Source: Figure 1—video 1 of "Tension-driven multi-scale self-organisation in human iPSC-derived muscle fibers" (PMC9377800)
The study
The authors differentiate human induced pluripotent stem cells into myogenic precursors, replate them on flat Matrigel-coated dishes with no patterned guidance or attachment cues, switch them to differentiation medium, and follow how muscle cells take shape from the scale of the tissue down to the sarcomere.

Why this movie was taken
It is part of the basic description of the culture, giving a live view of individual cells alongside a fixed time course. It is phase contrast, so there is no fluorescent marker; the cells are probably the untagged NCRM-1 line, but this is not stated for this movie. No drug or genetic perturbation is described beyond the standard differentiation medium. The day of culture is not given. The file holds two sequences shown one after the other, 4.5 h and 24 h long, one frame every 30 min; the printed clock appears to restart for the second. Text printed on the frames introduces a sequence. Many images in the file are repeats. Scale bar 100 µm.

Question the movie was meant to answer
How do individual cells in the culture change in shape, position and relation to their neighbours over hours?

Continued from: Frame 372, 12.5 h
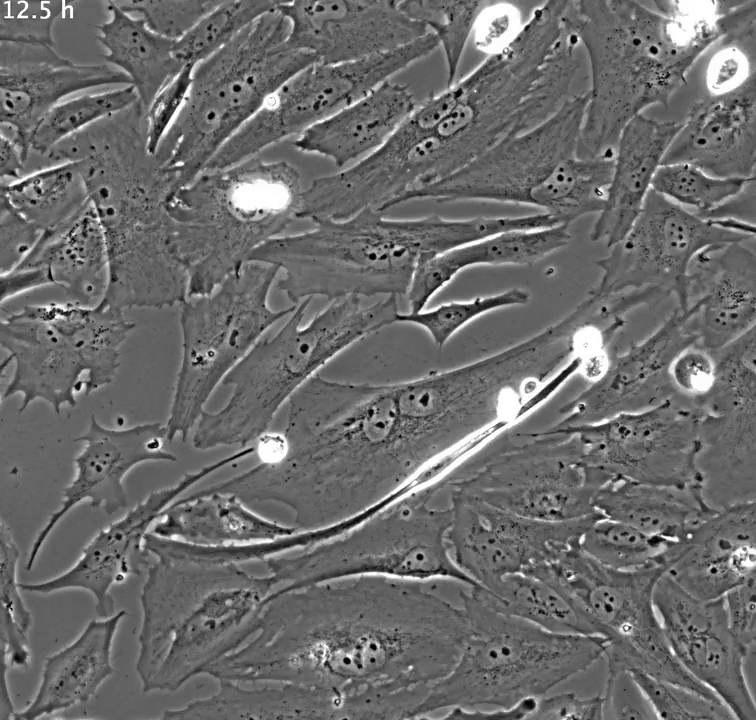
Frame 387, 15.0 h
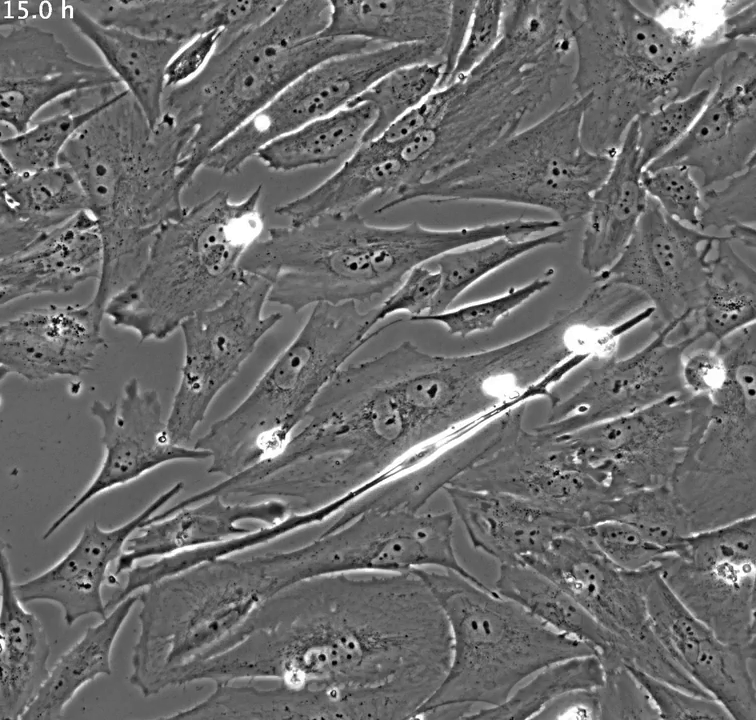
The outlined myotube resumes elongating at both ends, so the slowing at 12.5 h was a pause rather than lasting dominance by tension. A broad, thin protrusion appears beyond the spheres at 13.0–13.5 h, though part of this sheet may belong to the binucleate cell underneath. By 15.0 h it has become a slender, phase-dark tip well past the spheres. The lower end also pushes outward and turns along the neighbouring flat cells. Actin-driven spreading followed by consolidation into a stiffer, microtubule-supported process would explain this; no cell visibly joins.

The neighbour tethered to a sphere loses that attachment by 13.5 h and retracts the process. The small stellate cell drops its side arm and becomes a spindle, while the binucleate cell's ruffled margin advances into the gap.

The two rounded cells near the upper margin do divide, one by 13.0 h and the other by 14.0 h, supporting my mitotic reading. The second pair respreads as narrow cells squeezed between aligned neighbours.

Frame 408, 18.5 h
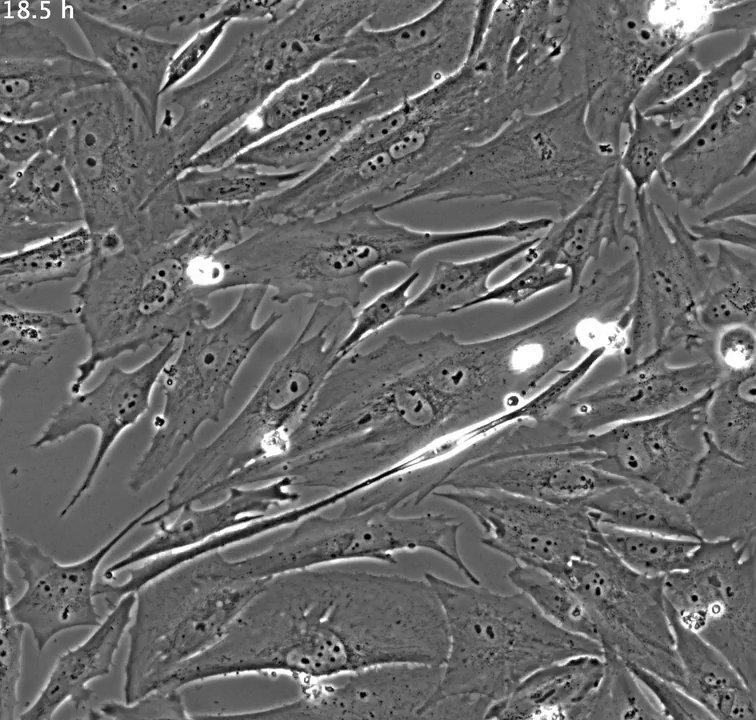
The outlined myotube's latest growth does not hold. Its lower tip shoots thinly across the gap, bringing the cell to about 440 µm at 16.0 h, then pulls back from 16.5 h. By 18.5 h both ends have retreated, leaving the cell about a tenth shorter than at 16.0 h and only slightly shorter than at 15.0 h. The upper tip withdraws by roughly 15 µm to lie just past the spheres, and a side spike below them, clearest at 18.0 h, disappears. Weak tip adhesions yielding to actomyosin tension would explain this, while the refractile shaft keeps its axis. My reading of the upper extension as consolidated was premature: tips advance and retract around a more stable core.

The binucleate cell underneath shifts its nuclei toward the spheres, and the nearer sphere moves the same way, separating from the fibre by 18.0 h. It therefore probably rides on that flat cell and has not fused with the myotube.

Further down, the cell with clustered nuclei tightens one margin into a smooth concave edge as a gap opens beside it, probably through cortical contraction. The small stellate cell crawls up to its neighbours, still separate.

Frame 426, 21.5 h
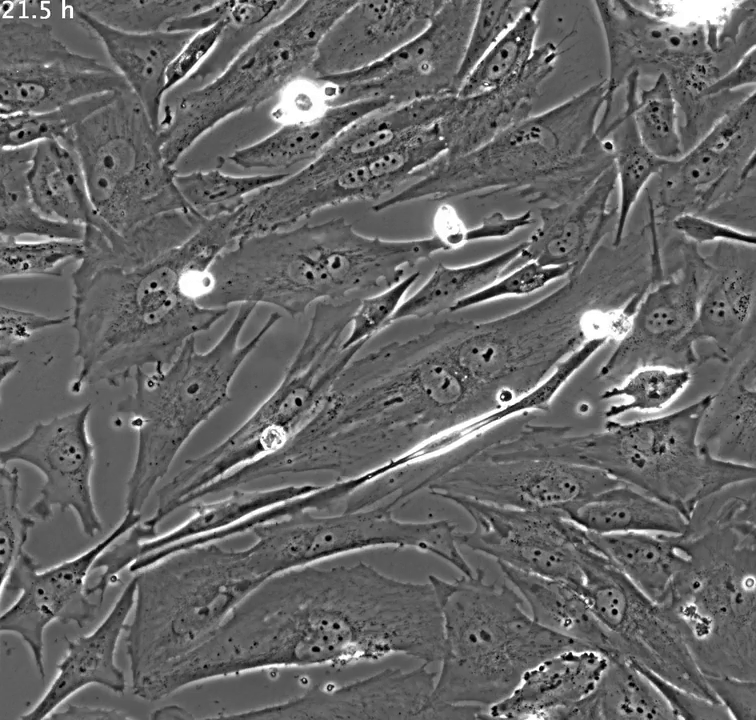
The outlined myotube makes another bold but short-lived advance. Its lower tip darts about 40 µm into the gap by 19.5 h as a straight, thin, phase-dark rod, nearly matching its length at 16.0 h. It then retreats step by step through 20.0–21.0 h and ends about a twentieth of the fibre's length behind its starting point. Actin-driven protrusion without lasting adhesion, reversed by tension, would explain this; it repeats the earlier advance and withdrawal at the same end, while the axis holds. The upper end stays by the remaining spheres as the shaft below it broadens and darkens, probably through cytoplasmic redistribution.

Beside the lower shaft, a ragged neighbour draws in its leading margin and becomes a smooth spindle parallel to the fibre. This suggests contact guidance and could precede fusion, but their boundary persists.

The nearer sphere leaves by 19.0 h; apparently the same one then settles on another cell's process. It was therefore only loosely attached, perhaps dead or dying.

Further up, a slender cell rounds by 19.5 h but remains undivided at 21.5 h, longer than most earlier divisions, so delayed mitosis or death is possible. Near the myotube's upper end, another cell contracts sharply after 21.0 h.

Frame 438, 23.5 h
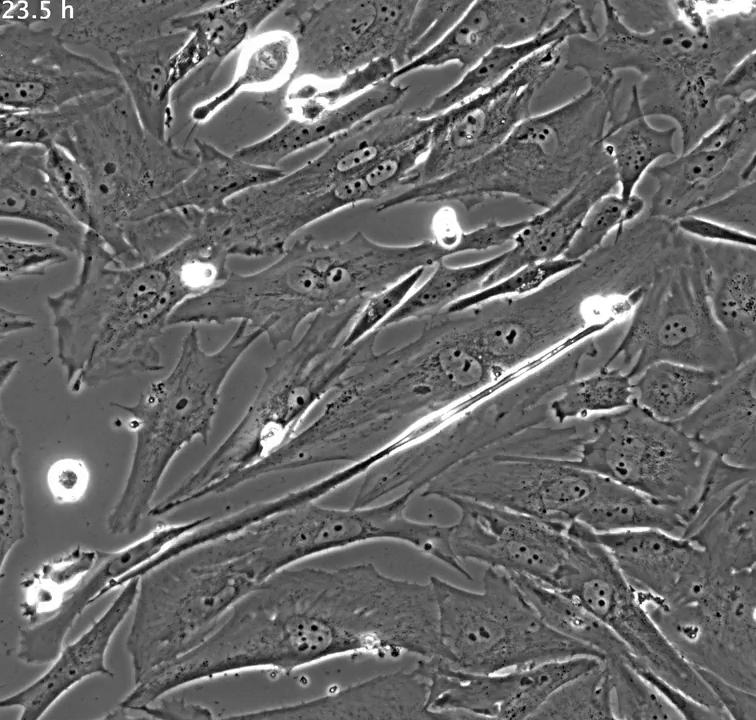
The outlined myotube pulls into a nearly straight cable. The bend and broad dark stretch below the spheres at 21.5 h are gone by 23.0 h, and refractile edges now run almost to the upper tip, suggesting a thicker, rounder profile. Tension between held ends, with cytoplasm spreading along the shaft, would explain this. Its lower tip seems to regain about a tenth of the fibre's length, although overlap there makes this uncertain. The parallel spindle slides along it toward that tip, still separately outlined, so there is guidance but no evidence of fusion.

The cell that contracted near the upper end was entering mitosis: it shows a metaphase-like bar at 22.0 h, splits by 22.5 h and respreads by 23.5 h. The long-rounded cell further up becomes two-lobed at 23.5 h, favouring slow mitosis over death. Its neighbour, and two cells near the lower tip, also round up; the one closest to the tip turns ragged, perhaps dividing or blebbing.

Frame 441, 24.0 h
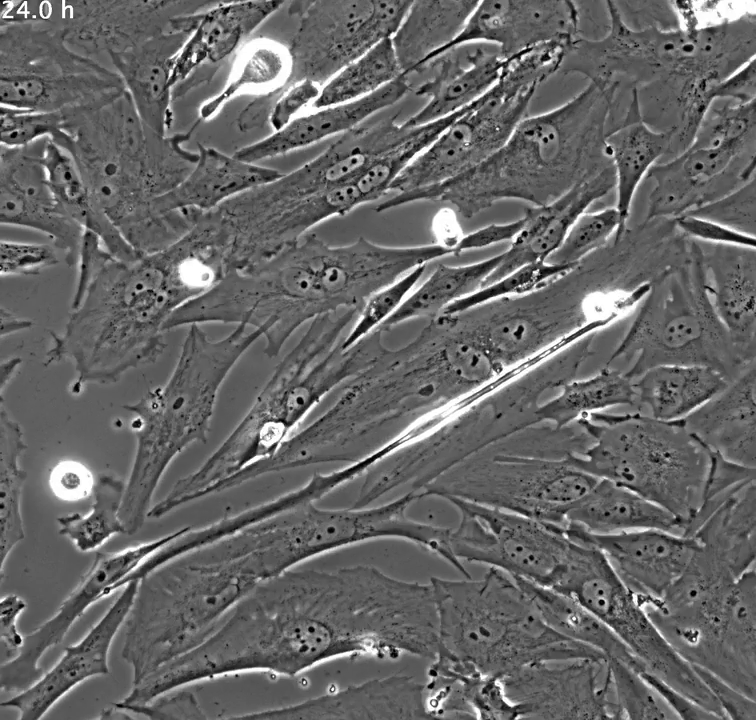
The outlined myotube keeps its straight axis through the last half hour, with only small tip movements: the upper tip edges further past the spheres, while the lower tip seems to draw back slightly beneath the overlapping spindle. Tension between held ends probably still sets its shape. The parallel spindle slides further along it, its nucleus moving past the lower shaft and its leading end reaching beyond the fibre tip. Their boundary remains, so this sequence ends without visible fusion.

The ragged cell near that tip did divide, which weakens my blebbing alternative. Two small ragged cells now lie on opposite sides of the spindle's front, showing how quickly daughters crawl apart by actin-driven motility. The nearby round cell remains undivided. Further up, the two-lobed cell has lost its bright roundness and a small, flatter cell lies there, supporting completed division, although its sister is uncertain. Its neighbour stays rounded. Precursors therefore keep cycling around a persistent fibre.

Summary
Human myogenic precursors build fibres by reshaping and joining cells while neighbours keep dividing. In the first sequence, a compact myocyte narrows within about 1 h and touches a slender process by 1.0 h. It loses its visible boundary with that process by 3.5 h. This unit then appears to join a granular cell, and by 4.5 h its nucleus has moved about 20 µm to lie almost end to end with that cell's nucleus across the former junction. Only two nuclei can be counted, and none was visible in the process, which may have been an arm of the granular cell.

In the second sequence, the outlined cell contracts by 1.0 h, becomes three-pronged at 2.0 h, and keeps two opposed arms by 3.0 h. It then grows from roughly 240 µm at 4.0 h to about 440 µm at 16.0 h with no visible fusion. Both tips retreat by 18.5 h, and the lower one darts out about 40 µm again at 19.5 h before withdrawing. The axis holds throughout, and by 24.0 h the cell is a nearly straight, refractile cable about as long as at 15.0 h, although a spindle overlaps its lower tip. Actin-driven protrusion, selective adhesion and actomyosin tension probably explain this. Several precursors round, divide and respread in both sequences.

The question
The movie answers the question partly. It clearly shows cells changing shape and position: the myocyte narrows and crosses its partner (0–2.5 h, first sequence), and the myotube switches axis (1.0–4.0 h), lengthens at both ends (9.0–15.0 h), extends and withdraws its lower tip twice (15.0–21.5 h) and straightens (21.5–24.0 h). Neighbours align beside the fibre, most clearly the spindle at 21.5–24.0 h, yet stay separate.

Merging is less secure. Lost boundaries and the approach of two nuclei at 3.5–4.5 h favour fusion, but phase contrast cannot prove shared cytoplasm. One example of each behaviour, with unstated culture days, cannot show how typical they are or how tissue-wide alignment arises.

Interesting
1. A myotube can choose its axis after starting to polarise: it drops its original tip for two arms along a neighbour's margin (1.0–4.0 h). I am confident of the switch, less so of guidance by the neighbour. Isolated versus paired cells, with actin and microtubule reporters, would test this.

2. The fibre's core outlasts its tips, which advance and retreat around a refractile shaft (9.0–24.0 h). The shaft may be a tension-bearing cable that precedes or contains sarcomeres. The behaviour is clear; the interpretation is a guess. Cutting the shaft by laser and measuring recoil, with live α-actinin imaging, would test it.

3. One flat cell near the upper margin appears to keep three clustered nuclei together from 0.0 to 24.0 h, carrying them about 50 µm between 10.5 and 12.5 h alone. Multinucleation may therefore not impose a fibre shape. Shared movement makes one cell likely, but its origin and identity are unknown. Mixed membrane and nuclear labels, lineage tracking and myogenin staining would separate fusion from failed cytokinesis.

